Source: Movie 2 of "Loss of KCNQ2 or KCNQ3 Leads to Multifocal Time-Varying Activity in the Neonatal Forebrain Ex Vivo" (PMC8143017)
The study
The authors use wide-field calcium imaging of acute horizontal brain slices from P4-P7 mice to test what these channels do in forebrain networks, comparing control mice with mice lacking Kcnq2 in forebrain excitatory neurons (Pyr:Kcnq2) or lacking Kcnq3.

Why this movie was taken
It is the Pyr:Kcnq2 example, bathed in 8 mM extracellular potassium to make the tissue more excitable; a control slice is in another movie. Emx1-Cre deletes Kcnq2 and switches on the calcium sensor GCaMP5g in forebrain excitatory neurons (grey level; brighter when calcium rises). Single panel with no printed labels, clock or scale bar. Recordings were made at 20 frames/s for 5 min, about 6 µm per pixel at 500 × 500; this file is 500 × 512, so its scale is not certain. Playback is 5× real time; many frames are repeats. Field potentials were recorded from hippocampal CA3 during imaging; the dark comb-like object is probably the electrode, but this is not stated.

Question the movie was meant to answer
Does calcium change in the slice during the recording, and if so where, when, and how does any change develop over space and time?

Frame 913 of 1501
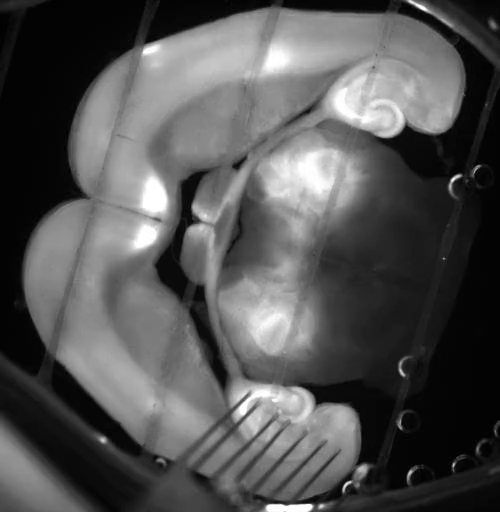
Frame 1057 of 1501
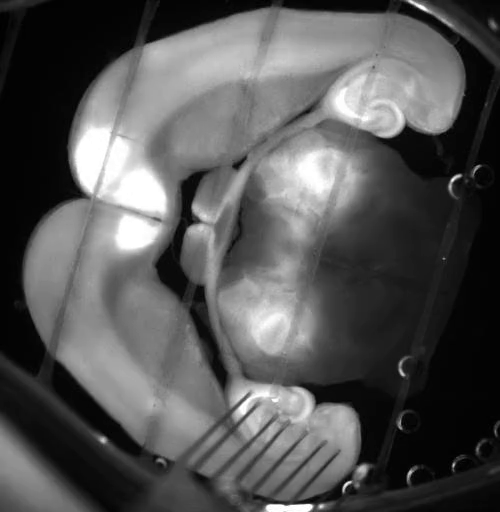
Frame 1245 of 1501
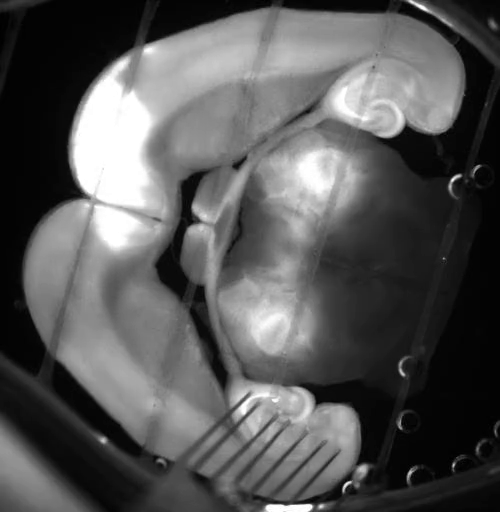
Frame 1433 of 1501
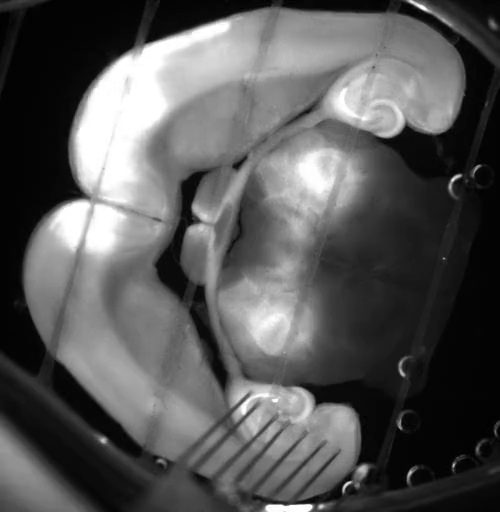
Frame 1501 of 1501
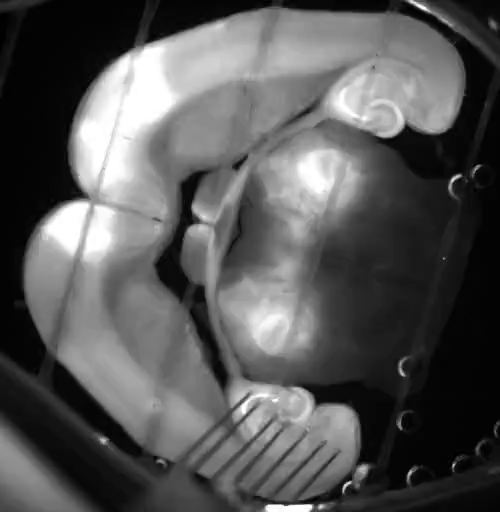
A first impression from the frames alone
A small subpial hot spot fires alone about 70 s before the frontal front arrives, then seems to be where the superficial breakout starts. Seen: a tiny patch just under the pia lights near frames 900-913, far from both active regions, and fades within seconds. A patch at nearly the same place lights ahead of the frontal event near frame 1245. Superficial flashes follow in that area, and by frames 1415-1433 a strip extends from it along the pia. The notes treat these as separate events. Inference: a fixed, unusually excitable superficial site may fail alone and be captured once neighbouring activity or potassium helps it. That would make skips ahead of the front predictable from earlier local hot spots rather than random.

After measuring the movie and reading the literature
Same tiny surface spot lights twice
In one mouse brain slice lacking Kcnq2, a tiny patch near the brain surface lit up by itself, lit again at the same place about 68 seconds later as a wave of activity arrived beside it, and was later crossed by a pulse from that wave that ran on along the surface.

The main claim cannot be properly tested here: we have one site, two ignitions and one slice, no second front at that site, and no recording with the thread moved. None of the three other movies shows a recurring site.

What is seen is clear. A small patch just under the pia, silent for about 174 s, brightens around frame 898 to at least 46% above baseline, spreads a little both ways and dies within about 10 s while nearby pia stays dark. The slice does not move. About 68 s after the first firing, as the frontal event reaches a hold-down thread, the same patch lights on the far side. Its centre is 1.4 px from the first and it contains the first footprint. At frame 1243 activity dips to 9% between front and patch and is 25% in the patch; the thread does not hide activity, since that stretch later reads 41-55%. The patch therefore appears to ignite ahead of contact, although conduction below the imaged surface is possible.

The last step of the reading is wrong in part. The superficial strip does not ignite alone at the spot. Five pulses reach it before the strip is fully lit; four stop close by, and one, coming from the front at about frames 1330-1348, crosses it and runs along the pia at about 7.5 px/s. The spot lies on the escape route. It is not shown to be the source or the cause.

Nor is it the only place active ahead of the front: separate pial peaks appear at arcs 460-520 between frames 1042 and 1195, and one new island at arc 470 lit 11 px ahead and stayed lit. What sets the patch apart is that its first firing was far from other activity and transient.

The cause is untested. The patch abuts the thread at the pia, and the single isolated flash of Movie 4 is thread-adjacent too, so pressure or damage is a serious rival. Movie 3, apparently the same slice under blockers, is quiet there, but no front approaches. Candidate flashes in control Movie 1 were edge flicker.

The paper already reports upper-layer, multifocal starts in Movie 2; the figures opened (2-6, 8, 9) cannot resolve this patch. The nearest opened work, PMC5550430, shows failed and spreading events sharing an origin at a drug-made focus. What remains is one spontaneous example, worth checking in the raw recordings with flashes scored against thread positions.

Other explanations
These overlap and do not sum to 100%.
1) Preparation effect, about 35% as the cause of the low threshold. The patch abuts a hold-down thread where it crosses the pia; the one isolated Movie 4 flash is also thread-adjacent. Foci at the active front were also detected by threads at frames 592, 625 and 1168 (thread identity there judged by eye). Against: no other crossing gave a far-isolated pial flash, and the site is silent in Movie 3 with the thread in place. Thread pressure was not measured.
2) Chance recurrence amid commonly excitable superficial cortex, about 30%. Separate peaks ahead of the front occur at arcs 460-520 too, and the front had to come past this site. Against: close overlap, and the only far-isolated transient pial firing.
3) Second flash conducted from the front, about 20%. It coincides with arrival at the thread. Against: 9% trough and rise at arc 554 ahead of 546. A route below the imaged surface is not excluded.
4) Motion, bubble, debris or codec artefact, under 3%: no drift, graded rise and fall, lateral spread.

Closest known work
PMC8143017 (source; passages and seven figures opened): superficial, multifocal starts in this movie; no single site followed.
PMC5550430 (passages opened; nearest): in awake mouse visual cortex, brief interictal events and seizures start alike, 94% of events in V1 near the picrotoxin pipette. Same: failed and spreading events share a place of origin. Differs: drug-made focus in vivo; here a spontaneous small subpial patch, re-lit when a front arrives.
PMC2854117 (passages opened): repeated local NMDA in entorhinal slices makes a site of local activity that seeds a spreading discharge. Differs: imposed site.
PMC6462485, PMC8797236, PMC7147746, PMC11183216, PMC10318362: search openings only, not opened; none of the openings describes a re-used site.
Left as new: one untreated patch re-lit beside an arriving front, n = 1.

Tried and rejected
Whole-slice isolated-focus detector: many false hits at bubbles, reflections, electrode edges and CA3; used only for candidates. Pial island test caught the first firing but merged the second with the front's halo; profiles were used instead. Footprint pair 901/1240 had zero overlap because the mask picked a rim pixel (155,38). Later footprints shift towards the thread (peak 143,54), with IoU 0.27-0.37 for the 904/1345 and 904/1288 pairs and 0.19 for 901/1345. First strip-speed fit (2.4 px/s) was spoiled by an early point; redone as 7.5 px/s. My earlier statement that no other isolated flash occurred on arcs 440-670 before recruitment was too wide: arc 470 lit 11 px ahead of active tissue at 1042. Speeds stay in px because 6 µm/px gives a 3 mm field, which seems too small for both hemispheres (inference).

